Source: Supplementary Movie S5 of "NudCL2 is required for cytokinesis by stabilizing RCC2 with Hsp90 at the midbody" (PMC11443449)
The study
The authors use CRISPR/Cas9 to knock out NudCL2, a co-chaperone of Hsp90, in human HEK-293 cells, and compare how knockout and wild-type cells divide.

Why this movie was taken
It belongs to the set of Movies S1-S6, live imaging of wild-type and two NudCL2 knockout lines (KO-1 and KO-2). The file has no caption of its own; from the file order and the DNA signal it is probably a knockout line, most likely KO-1, but this is not stated. Single panel: grey is differential interference contrast (DIC), blue is DNA (Hoechst 33342, according to the methods). Spinning-disk system, 40x oil objective, 37°C; the methods give z-series every 5 min. 38 frames. The printed clock is hours:min and reads 03:00 in the last frame; the first frame carries no clock. In the related figure, 00:00 is the first frame in which separating sister chromatids are seen. No scale bar is visible in the first and last frames.

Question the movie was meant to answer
How do the DNA and the outline of a dividing cell change over time when NudCL2 is absent, for comparison with wild-type cells?

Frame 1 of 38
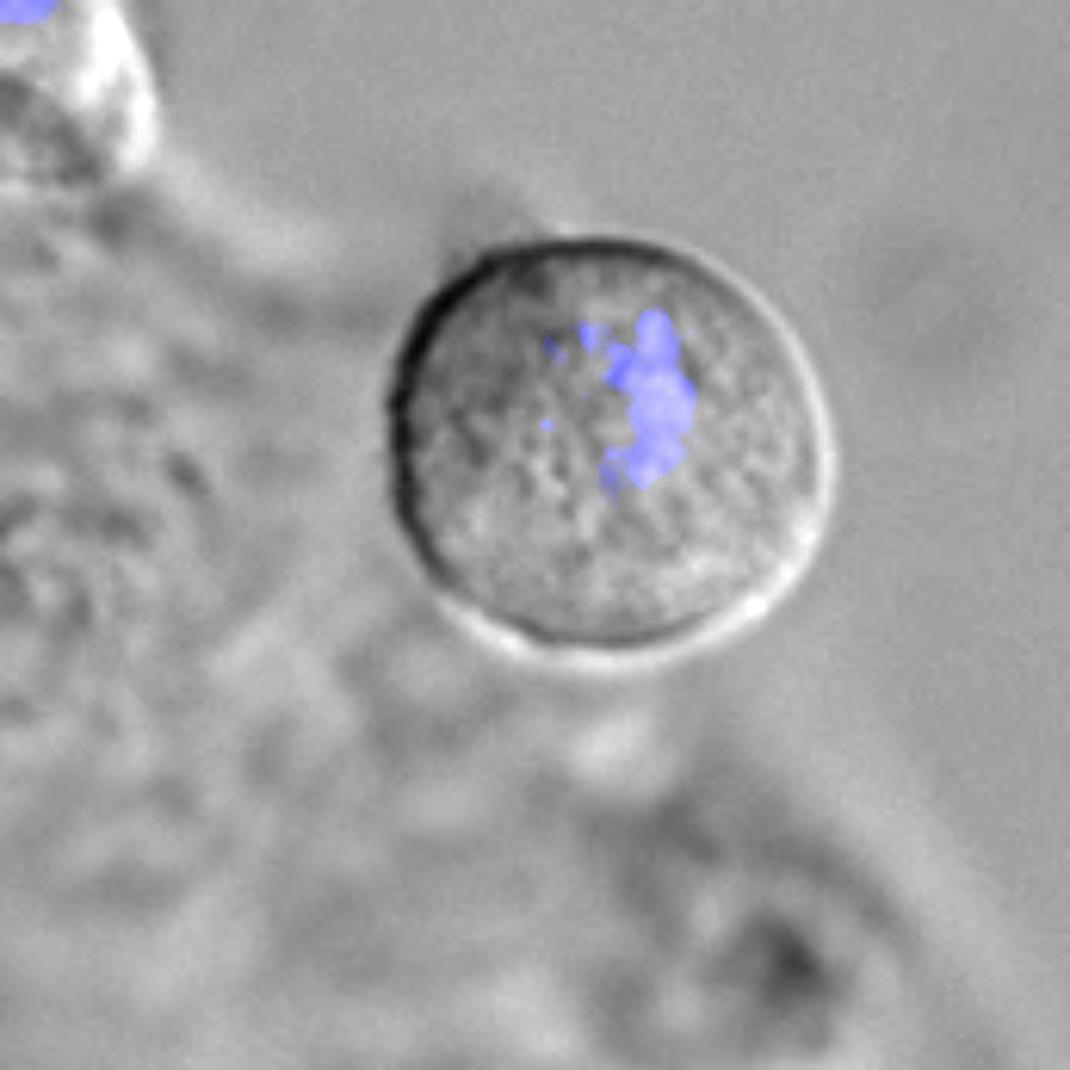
The cell at the centre is a human HEK-293 cell in mitosis, probably lacking NudCL2. It has rounded up, which in other animal cells depends on loosened adhesion, osmotic swelling and a stiffened actomyosin cortex, and gives the spindle room to work. Normally, spindle microtubules bring chromosomes to the equator. Once kinetochores are attached, the checkpoint releases APC/C, separase cuts cohesin and the sisters part. RhoA then drives an actomyosin ring inward, and abscission cuts the last bridge at the midbody. NudCL2 helps Hsp90 stabilise client proteins; earlier work adds cohesin subunits (PMC6339671), the dynein regulator LIS1 and myosin-9, a non-muscle myosin heavy chain (PMC7360774), so its loss could disturb both chromosome segregation and the ring. The movie tests which steps fail.

The cell now looks like late prometaphase or metaphase: Hoechst marks one compact, irregular bar of condensed chromosomes, with no separated sister sets and no furrow. The plate lies off-centre, and small DNA pieces sit apart on its wider side. These may be chromosomes not yet aligned, a defect reported after NudCL2 knockdown in HeLa and HEK-293 cells (PMC6339671), although thresholding or a limited focal range could also isolate such spots. With 5-min intervals and a final clock of 03:00, this frame would fall about 5 min before sister separation. The unlabelled spindle must be inferred, probably lying across the bar.

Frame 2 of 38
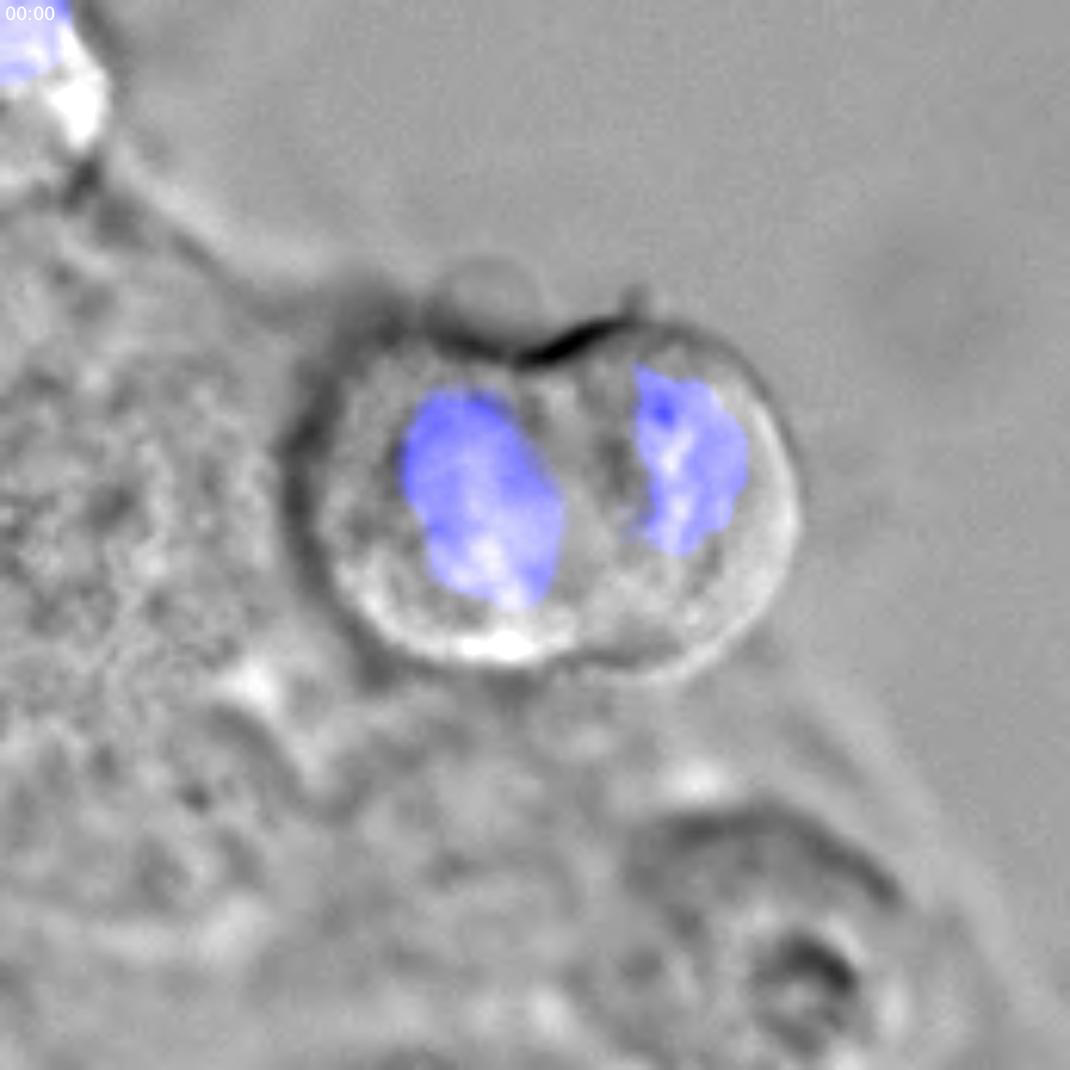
The cell has passed the checkpoint and entered anaphase, and cytokinesis is already starting. The single chromosome bar has become two Hoechst masses well apart, as expected once separase cuts cohesin. They moved apart across the old plate, supporting the inferred spindle axis. Between them the cortex is folding in, deeply on the free side and only slightly opposite, so the actomyosin ring is probably closing unevenly, which is common in other cells too. A rounded bulge beside the furrow may be a bleb, which could relieve pressure.

No DNA crosses the furrow plane, so this frame shows no clear bridge or lagging chromosome; only a short tail on the smaller mass points inward. The other mass looks larger, which could mean unequal segregation, but tilt, focus or thresholding could explain it equally well.

So much change is compatible with a 5-min gap: in two other recordings from this study a single plate also becomes two well-spaced sets in one interval, though without a furrow yet.

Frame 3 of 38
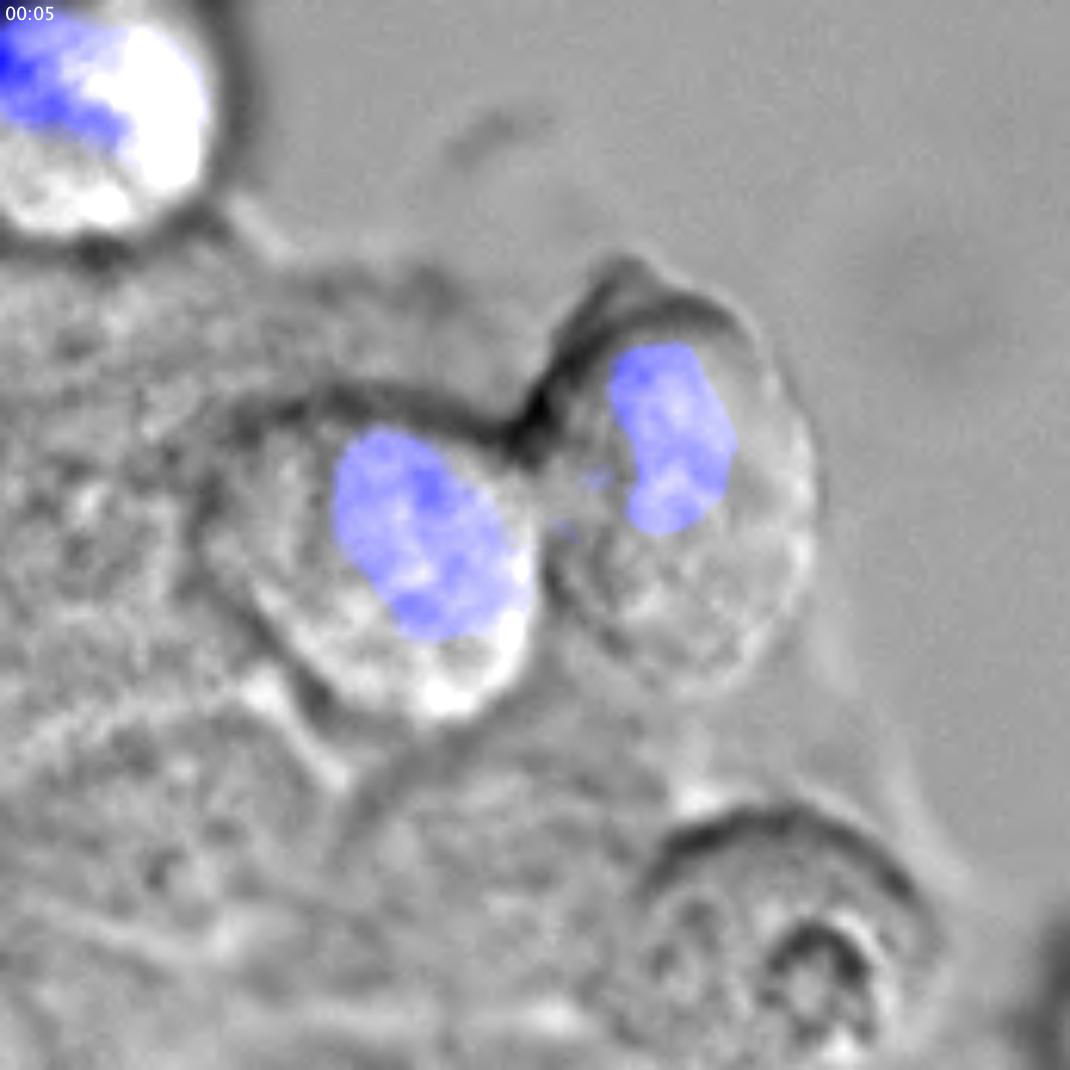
The contractile ring has closed most of the way within five minutes, taking the cell from anaphase into late anaphase or telophase. The cortex now folds in deeply from both sides, including the side that lagged before, so only a narrow neck joins the daughters. NudCL2 loss, if this is a knockout cell, has therefore not blocked furrow ingression here. The DNA masses have moved somewhat farther apart, probably through spindle elongation as well as the daughters' reshaping. The earlier bulge is gone, consistent with a transient bleb.

The important new feature is two faint Hoechst spots between the smaller mass and the neck, one of them close to the furrow. They could be lagging chromosomes or fragments, or the visible parts of a thin chromatin bridge; no continuous strand is seen. The inward tail noted earlier may have been an early sign of this. Unresolved sister cohesion or faulty kinetochore attachment could leave such DNA behind, but weak signal near threshold calls for caution. The masses still look unequal.

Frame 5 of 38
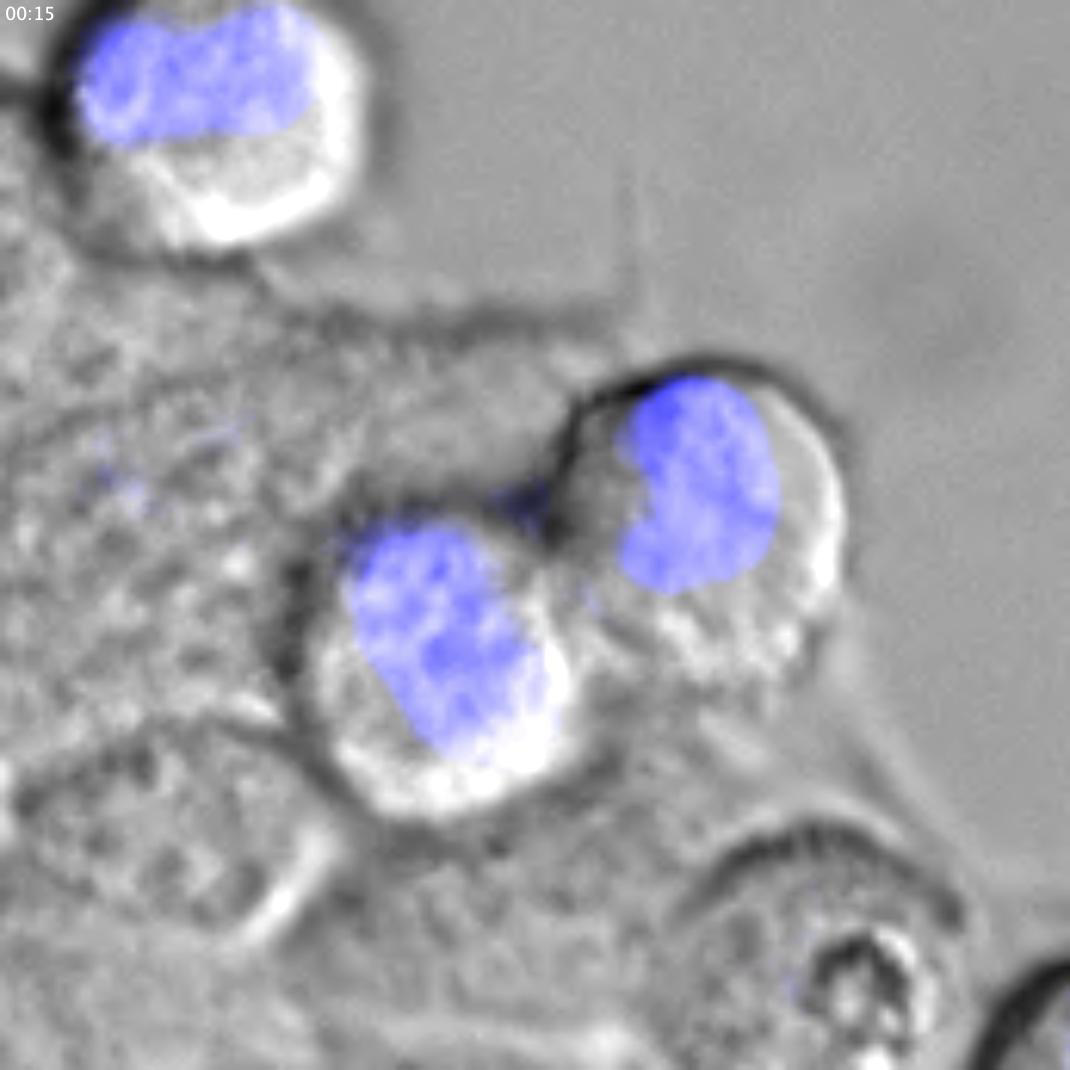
The daughters are moving through telophase: the furrow has nearly finished closing and each half is rounding up as a separate cell, still pressed against its sister. The dividing line between them is now sharp, though no midbody bridge can be made out between such closely pressed cells, so abscission cannot be called. The spindle's midzone microtubules have probably been compacted into that bridge.

The Hoechst masses have moved only about a tenth farther apart but look broader, especially the previously smaller one, which fits early decondensation as mitotic phosphorylation is reversed and nuclear envelopes reform. The two now look closer in size, which weakens my earlier suggestion of unequal segregation.

Faint Hoechst signal has moved from inside the smaller daughter to the notch between the cells, where it stays from 00:10 to 00:15 without forming a strand. Specks about as bright now appear over a non-dividing neighbour, so part of it may be background, and a chromatin bridge remains unproven. Another rounded cell nearby still shows one undivided DNA mass, probably mitotic.

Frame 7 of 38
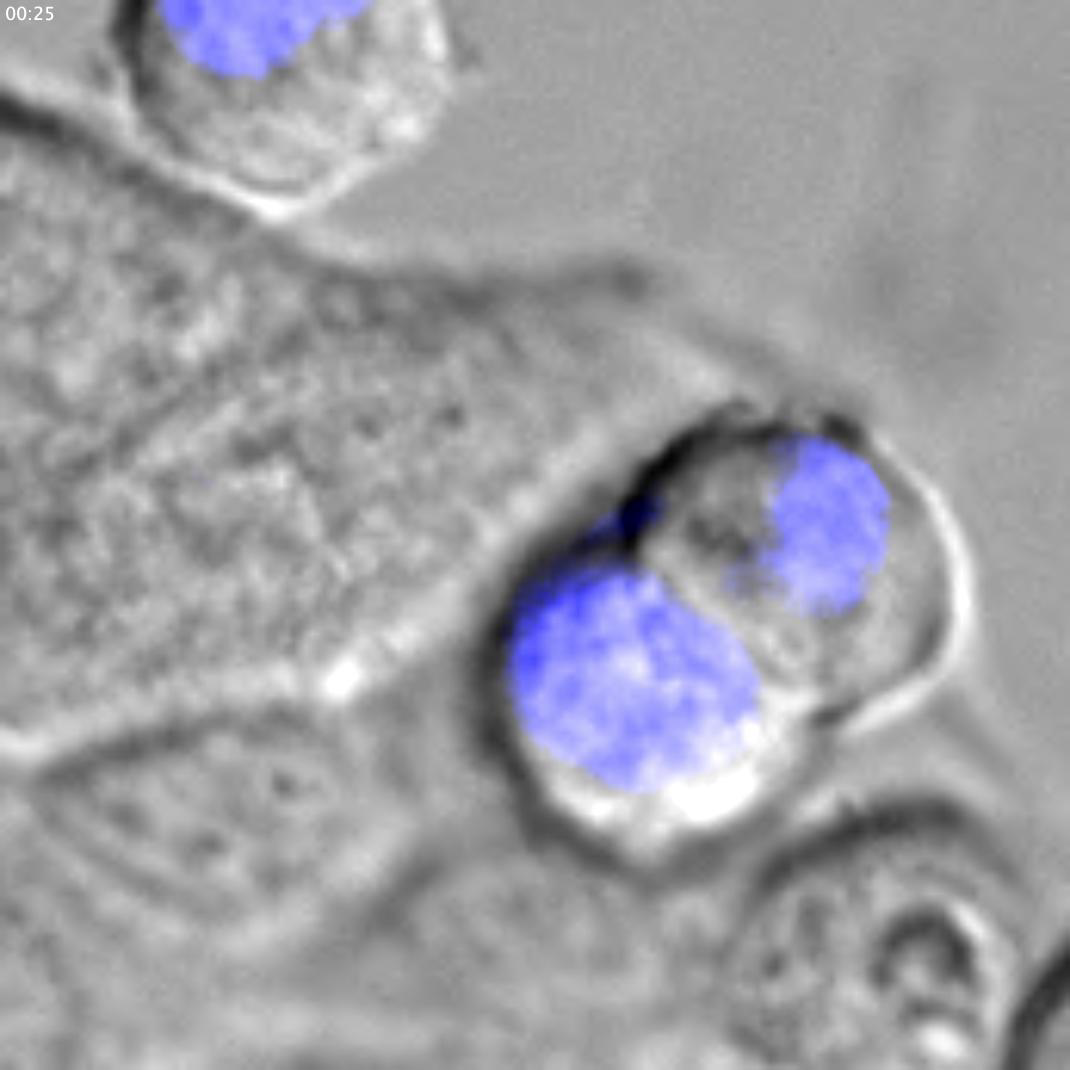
The daughters have stopped separating and are pressing together while the larger nucleus re-forms. The DNA masses have come closer, so spindle elongation is over; renewed adhesion or loss of the narrow neck's shape probably flattens the cells against each other. A boundary still runs between them, so the furrow shows no sign of regressing, though abscission remains unresolved.

The Hoechst mass in one daughter has swollen from a slanted bar into a broad, rounded body, consistent with chromatin decondensing and a nuclear envelope importing protein. Its sister stays narrow, with a faint patch on its inner side that might be a nuclear lobe or a separate fragment. The size difference has returned, so my reading that the two were evening out was premature; tilt or focus could still contribute.

Faint Hoechst signal now persists at the notch between the daughters, which makes background less likely than I suggested. Lagging DNA or part of a chromatin bridge is plausible, but no continuous strand joins the nuclei.

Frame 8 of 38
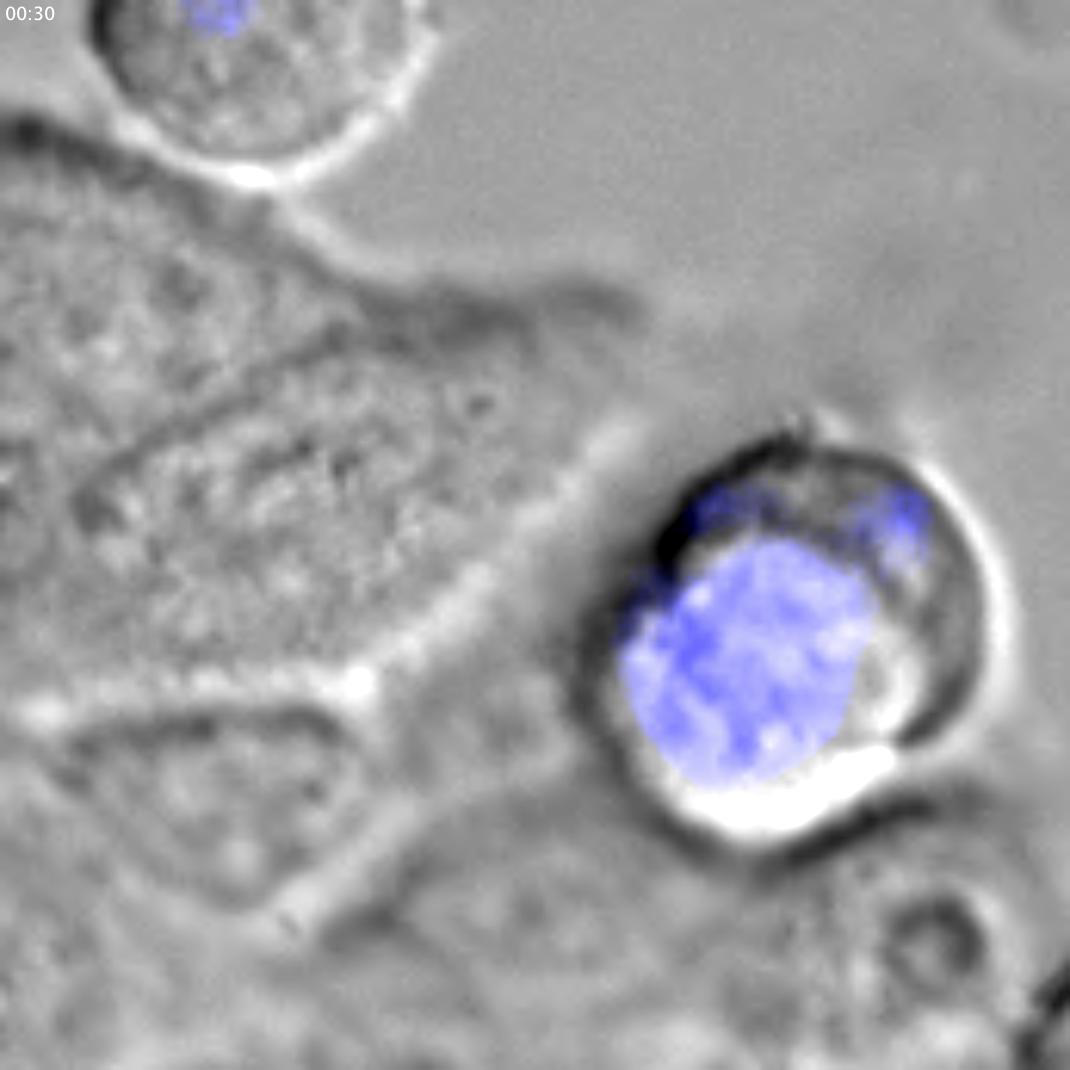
The daughters are collapsing together: within five minutes the pair has shortened from two side-by-side cells into one nearly round profile, and the larger nucleus has shifted toward its sister. Two explanations fit. The furrow may be regressing, as happens in other cells when the ring or midbody fails to anchor the cortex or chromatin stays trapped in the cleft, leaving a binucleate cell. Or one rounded daughter may be rolling over the other while still separate. A curved boundary still skirts the large nucleus and a notch remains at one end, so fusion is unproven, but my earlier confidence that the furrow was stable now looks premature.

The sister's Hoechst mass has shrunk to a faint patch. DNA cannot disappear this fast, so that nucleus has probably tilted or left the focal range; the rounded neighbour's signal has dropped too. Weak Hoechst patches persist near the old cleft, keeping lagging DNA or micronuclei plausible, though they could be out-of-focus parts of the sister nucleus.

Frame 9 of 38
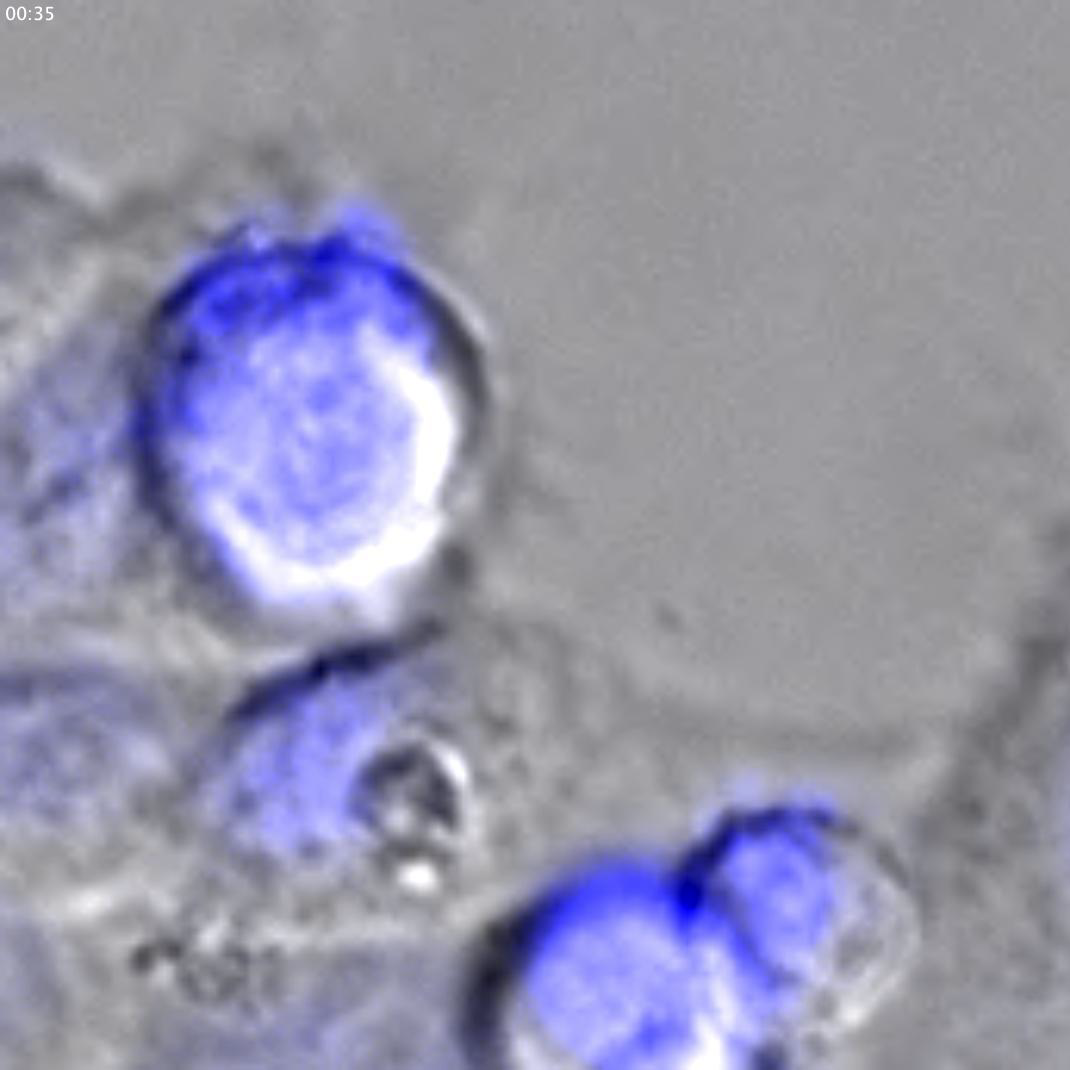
The daughters now lie almost completely over one another, and the pair has shortened further into a nearly round profile. A rounded body with a bright, refractile rim sits inside a larger dark outline, so two lobes are still stacked; a single smooth cell would not be expected to give such nested edges. The view has jumped and Hoechst display has changed, but the flattened neighbour with its ring-shaped vesicle and the rounded cell beyond it keep their arrangement, so this is very probably the same pair.

The nested outlines fit one rounded daughter rolling over its sister. They do not show whether the furrow still holds between the lobes: the contractile ring or midbody could already have lost its grip on the cortex, leaving both nuclei in one cytoplasm. Two distinct nuclei cannot be resolved, so a binucleate cell is not established. Small protrusions at the free edge may be blebs from an unsettled cortex.

The broad Hoechst haze does not mean the DNA has spread, since interphase nuclei have brightened too. Nearby, two touching rounded cells each contain DNA, but their history is unseen, so they need not be sisters.

